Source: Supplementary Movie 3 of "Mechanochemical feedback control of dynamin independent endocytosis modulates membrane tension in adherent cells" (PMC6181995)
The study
The authors change the membrane tension of cultured cells by stretching them, detaching them or altering the osmolarity of the medium, and test how endocytosis and the plasma membrane respond. They also ask whether attachment to a surface, and the focal adhesion protein vinculin, matter for these responses.

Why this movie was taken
It accompanies experiments on cells de-adhered from their substrate and kept in suspension, then exposed to osmotic changes (isotonic medium, diluted hypotonic medium, isotonic medium). It is a time lapse of one such cell. The text calls the cells wild type, probably mouse embryonic fibroblasts, but the line is not stated for this movie. It is a single greyscale fluorescence panel; the marker is not named in the available text, though a membrane label is likely. The label at top left names the medium ("Iso" is isotonic). The printed clock runs from 00:00 to 02:55 min over 36 frames, so about 5 s apart. Scale bar 5 µm (printed as "5 uM").

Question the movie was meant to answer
How, if at all, do the shape and membrane of an unattached cell change when the osmolarity of the medium is altered?

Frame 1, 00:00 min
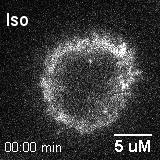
A cell lifted off its substrate has lost the focal adhesions that spread it, so it rounds up under cortical actomyosin contraction and is left with far more plasma membrane than a smooth sphere needs. In other rounded cells, that excess is stored in folds, microvilli and bleb-like bulges attached at points to the cortex (PMC4807848), while endocytosis removes some of it. Diluted medium should draw water in across the membrane; the cell would swell and use up this reserve before the bilayer itself has to stretch, since a bilayer tolerates only a few percent of area strain. Returning to isotonic medium should draw water out and leave surplus membrane to be refolded or internalised. The experiment asks whether an unattached cell follows this course.

Here, in isotonic medium, the cell is rounded and about 13 µm across. The label, probably on the membrane, concentrates in a ragged peripheral band 1–2 µm deep, with dense patches and a short projection on one flank. That is far thicker than one bilayer and fits a folded, slack surface, although noise and out-of-focus light also broaden it. The interior is dim apart from a few puncta, possibly endosomes. This is the baseline; one frame cannot report tension.

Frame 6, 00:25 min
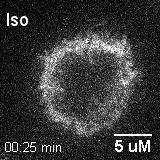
The cell stays near osmotic balance in isotonic medium, with no net water movement large enough to change its size: its outline remains rounded and about 13 µm across for 25 s. The membrane reserve also persists. The labelled peripheral band stays thick and ragged, and the projection on one flank keeps its dense patch just inside. That patch and projection line up as one oblique strand at times, which would suit a fold or ruffle cut in section. Its persistence makes it a real structure rather than noise, probably supported by cortical actin.

Small rearrangements continue within this steady state. The densest patch of the rim becomes more diffuse, perhaps as local folds shift or loosen. The interior puncta become faint or disappear, but small vesicles readily leave a thin focal plane, so this does not show endosome fusion or recycling. This stable baseline means that later swelling or smoothing could be compared against little spontaneous drift.

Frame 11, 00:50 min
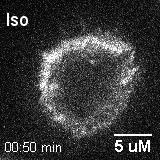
The cell keeps its volume in isotonic medium but slowly reshapes its surface. Its diameter has not changed, yet its outline goes from nearly round to angular, with blunt corners at the ends of the brightest arc of rim. A taut, swollen envelope would tend to pull such corners smooth, so they suit a slack membrane over an actin cortex that is probably contracting unevenly, although no actin or myosin is labelled here.

Between those corners the membrane band becomes denser and better defined over several frames, while the opposite flank stays diffuse. Folds may be gathering there, but a slight tilt or focus shift of this unattached cell could do the same. The flank projection now reads as an oblique strand almost 3 µm long crossing the rim, which strengthens the case for a fold or ruffle.

A punctum under the bright arc, probably an endosome, is clear again and stays nearly in place from about 00:40, so the earlier fading probably reflected focus and noise rather than loss.

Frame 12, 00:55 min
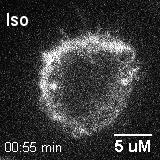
The cell remains in isotonic medium at the same size, about 13 µm across, so there is still no sign of net water entry, and its membrane reserve stays folded. What changes in these 5 s is local. A diffuse patch nearly 2 µm inside the edge of one flank condenses into a bright spot roughly 1 µm wide. It was already there, so it is probably an endosome cluster or the inner end of a fold moving into focus, rather than a new uptake event. In other cells a clathrin-coated vesicle is only about 100 nm wide and usually takes tens of seconds to form.

The reserve takes several forms. On the opposite flank the oblique strand keeps a dense inner end and a fainter outer tip. The neighbouring corner rounds out as a thin wall around a dim pocket, and the lower pole carries a hollow bulge about 1 µm wide; both suit small blebs of slack membrane, though without a cortex marker they could be looped folds. Two faint hair-like extensions about 1 µm long stand on the bright arc, probably filopodia or membrane tubes. The punctum beneath that arc has faded again, as a small vesicle leaving the focal plane would.

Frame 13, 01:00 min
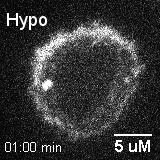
The switch to diluted medium makes the cell swell. Its section widens from about 13 to 14.6 µm, and it enlarges on nearly all sides, as expected if water enters down the osmotic gradient. If the cell is roughly spherical, that means some 40% more volume and 25% more surface. A bilayer cannot stretch that far, so the cell is probably unfolding stored membrane. The labelled band narrows from about 1.9 to 1.4 µm above the flank projection, the faint fuzz and hairs just outside the edge largely disappear, and the inner end of the oblique strand has faded. The bright arc opposite hardly thins. Blunt corners and a shallow dent remain, so the reserve is not visibly exhausted.

The swelling falls within one 5 s interval. Kidney duct cells swell with a time constant below 1 s (PMC2809319), so this is possible, but the clock may omit the medium exchange, and a focus shift could exaggerate the change. The interior spot brightens but keeps its distance from the displaced rim, suggesting attachment to cortex or membrane. Its brightening alone does not show new endocytosis.

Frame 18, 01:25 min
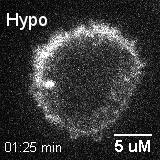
The cell holds its swollen volume in diluted medium: its section stays near 14.6 µm for 25 s, so the visible enlargement was already over by 01:00. Net water entry has probably slowed as the cytoplasm dilutes toward the medium's osmolarity. Regulatory volume decrease, in which cells lose ions and water, takes about 9 s in native kidney duct cells but at least ten times longer in kidney cell lines (PMC2809319); no shrinkage is visible here. The sustained size makes a brief focus jump a less likely cause of the earlier growth.

The membrane is still not drawn smooth. The shoulder above the flank projection straightens into a blunt corner, and the lower flank stays diffuse, as a surface cut obliquely would. At the lower pole a hollow bulge persists, and from 01:10–01:15 a second appears beside it, about 1 µm wide with a thin labelled wall around a dim centre. These are probably small blebs, where swelling pressure pushes slack membrane off the cortex, although already formed bulges could also be turning into the plane.

The bright inner spot persists, flattening and drifting inward by only about 0.3 µm, so it is probably a tethered endosome cluster or deep fold. Nothing shows a new vesicle pinching off.

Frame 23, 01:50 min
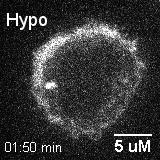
The cell stays swollen at about 14.7 µm across, so water entry and exit are now nearly balanced. Almost a minute after the switch it neither gains more volume nor visibly starts regulatory volume decrease.

The surface still rearranges a little at constant volume. At the shoulder above the flank projection a dense knot forms by about 01:45, with a notch between it and the projection's tip, perhaps a fold gathering or turning into the plane. The two hollow bulges at the lower pole persist at about 1 µm, neither growing nor retracting clearly over 25 s. In other cells an expanding bleb stops once a new cortex forms beneath its membrane; that may apply here, but no cortex is labelled. The brightest arc keeps its intensity, and its patchiness varies only within frame-to-frame noise, so it gives no sign of further flattening. The cell therefore still appears to hold membrane in folds and bulges after most of its swelling is done.

The inner spot keeps its place and size, which again suits a tethered compartment or deep fold. The gap between it and the rim looks clearer now, but it has varied from frame to frame, so it does not show scission.

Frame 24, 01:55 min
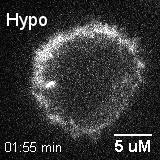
The cell remains swollen in diluted medium at about 14.7 µm across, so water fluxes still look balanced, with neither further swelling nor visible volume recovery in these 5 s.

Its membrane shows no lasting change either. The brightest arc is a little more uneven, but no more than it varies between other frames, so no folding or flattening can be read from it. The knot on the opposite shoulder dims slightly yet remains, beside the tip of the flank projection, and the two hollow bulges at the lower pole are still present though less sharply outlined. Membrane stored in folds and bulges has thus survived nearly a minute of swelling, again fitting a reserve that is not fully spent.

The inner spot stays in place but looks slimmer and more oblique. A tethered endosome cluster or deep fold turning slightly would look like this, and nothing shows it separating from the surface.

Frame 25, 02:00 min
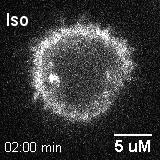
The return to isotonic medium reverses the osmotic gradient, and the cell shrinks from about 14.7 to 13 µm across. If it is roughly spherical, it has lost nearly a third of its volume and needs over a fifth less surface, so it must refold or internalise the surplus membrane. As with the swelling, the clock may omit the medium exchange.

Refolding fits better so far. The labelled band becomes denser around most of the rim, by about half along the lower flank where it had been faint, and it thickens again above the former flank projection. A short spur stands out on the opposite flank, below the inner spot, and hair-like stubs appear on the bright arc. The hollow bulges at the lower pole are no longer visible, perhaps drawn in or rotated out of plane, since the whole cell also shifts by about 1 µm. The interior haze rises evenly above its isotonic level; out-of-focus light from folded membrane above and below, or a changed focal plane, explains this better than new vesicles.

The inner spot briefly looks like a hook around a dim centre, about 1.5 µm across, which could be a deep fold or endosome cluster that has turned. In adherent fibroblasts this step produces invaginations about 2 µm wide against the substrate (PMC4490354); no such array appears in this plane.

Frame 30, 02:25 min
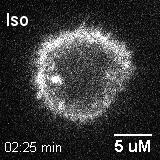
The cell loses the last of its excess water and then settles: its section narrows from about 13 to 12.5 µm by 02:10–02:15, about a tenth of its volume if spherical, and then holds. That is slightly narrower than the original 13 µm. Solutes lost during the hypotonic minute would leave a cell smaller in this way, but a section cut a little off the equator would look the same.

The surplus membrane still seems to be held largely at the surface. The labelled band stays thick, and over about 15–20 s the faint fuzz just outside the edge returns to its original level, as if fine folds or projections re-form. The arc above the inner spot flattens toward a blunt corner, and a dense patch forms along the lower rim at about 02:20. These suit slack membrane refolding over a contracting cortex. Two hair-like extensions, up to about 2 µm long, are clearest from 02:05 to 02:20, and only a short stub of one is evident at 02:25. They are probably filopodia or membrane tubes, and could simply be swaying through the focal plane.

The inner spot loses its hook shape within 5 s, so that dim centre was probably orientation or noise rather than a relaxing fold. The spot persists beside the rim, and no new internal vesicles can be established.

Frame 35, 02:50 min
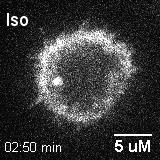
The cell is at osmotic balance again: over 25 s in restored isotonic medium its section stays about 12.5 µm across, so net water loss has stopped. It remains slightly narrower than at the start, from some lost solute or a focal plane a little off the equator.

The surplus membrane still appears to be stored at the surface. Along the bright arc the labelled band deepens gradually, from about 1.5 to 1.7 µm, and holds more label while the outline stays constant. That suits folds still gathering over the cortex, although slow tilt could add to it. No row of micron-sized pockets forms inside it. One hair-like extension lengthens again at 02:30–02:35, then fades to a broad stub, while another, about 2 µm long, is clear at 02:50 beside the lower flank, where only a nub showed before. This coming and going favours filopodia or tubes swaying through focus over retraction.

The inner spot becomes compact and round, about 1 µm wide, and somewhat brighter, about 2.5 µm from the cell edge. That shape suits an endosome cluster better than a fold, but a fold seen end-on would look the same, and no scission is visible.

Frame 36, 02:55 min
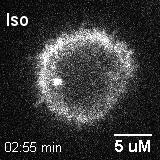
The cell ends the movie at osmotic balance in isotonic medium, its section still about 12.5 µm across, so no net water movement shows in these last 5 s. The spot inside the rim keeps its place and is only slightly flatter, and the hair-like extension beside the lower flank is reduced to a short stub. Both changes are within the earlier flicker, so neither shows uptake or retraction.

Nearly a minute after shrinking, the surplus membrane has still not gathered into visible micron-sized pockets or new internal vesicles. The labelled band remains thick and ragged, so folds at the cortex probably hold most of it. In adherent fibroblasts such pockets form almost at once, driven by expelled water confined between membrane and substrate, and they fail to form when the substrate lets water through (PMC4490354). Without an attached face, water can leave in all directions, which may explain their absence here. One blurred plane of one cell cannot exclude pockets elsewhere, or endocytosis through carriers too small to resolve.

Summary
A suspended cell rounds up and keeps more membrane than a smooth sphere needs, in folds and bleb-like bulges at the cortex (PMC4807848). Since a bilayer stretches only a few percent, this reserve lets the cell change volume. From 00:00 to 00:55, in isotonic medium, the cell held a section about 13 µm across with a thick, ragged membrane band. At 01:00, in diluted medium, water entered and it swelled to about 14.7 µm. If it is spherical, that means some 40% more volume and 25% more surface, so it probably unfolded stored membrane; the band thinned along parts of the rim and the fuzz outside it faded. It stayed swollen until 01:55, with no visible volume recovery and with small hollow bulges, probably blebs, at the lower pole. At 02:00, back in isotonic medium, it shrank to about 13 µm within a frame and to 12.5 µm by about 02:15, then held steady to 02:55. The band thickened and the fuzz returned, which suits refolding.

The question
The movie answers the question partly. The unattached cell swells in diluted medium (00:55 to 01:00, sustained at 01:55) and shrinks on return to isotonic medium (01:55 to 02:15). It stays roughly round, with blunt corners, and ends about 4% narrower than it began, through lost solute or a shifted focal plane. From 02:00 to 02:55, no micron-sized pockets or new vesicles become evident in this plane, although the cell must handle surplus membrane. That agrees with work on adherent fibroblasts, where such pockets need expelled water confined against a substrate (PMC4490354), but there is no adherent cell here for comparison. One noisy plane of one cell, with an unnamed label, cannot exclude pockets elsewhere or uptake through small carriers, and tension was not measured.

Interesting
A bright spot about 1 µm wide lies roughly 2–2.5 µm inside the cell edge, emerging from about 00:40 and persisting to 02:55 through both volume changes. It may be a tethered endosome cluster or a deep fold. Its persistence is fairly certain, its identity is not. A membrane-impermeant quencher would dim a fold but not a sealed endosome; endosome markers would help.

The membrane band thins most above the flank projection during swelling, by about a quarter, while the opposite arc hardly changes. The reserve, or its attachment to cortex, may be unevenly distributed. My confidence is low, because tilt or focus could produce this. Three-dimensional imaging with actin and phosphorylated ezrin–radixin–moesin markers would test it.

Hair-like extensions are faint before swelling, are not evident while the cell is swollen, and reach about 2 µm after shrinkage. They may be filopodia, or tubes storing surplus membrane. My confidence is moderate that they are real, low that volume controls them, since focus could do the same. Two hollow bulges, by contrast, are clearest during swelling, so pressure may push slack membrane off the cortex. Fast volumetric imaging with actin labelling, and repeated osmotic cycles, would help.

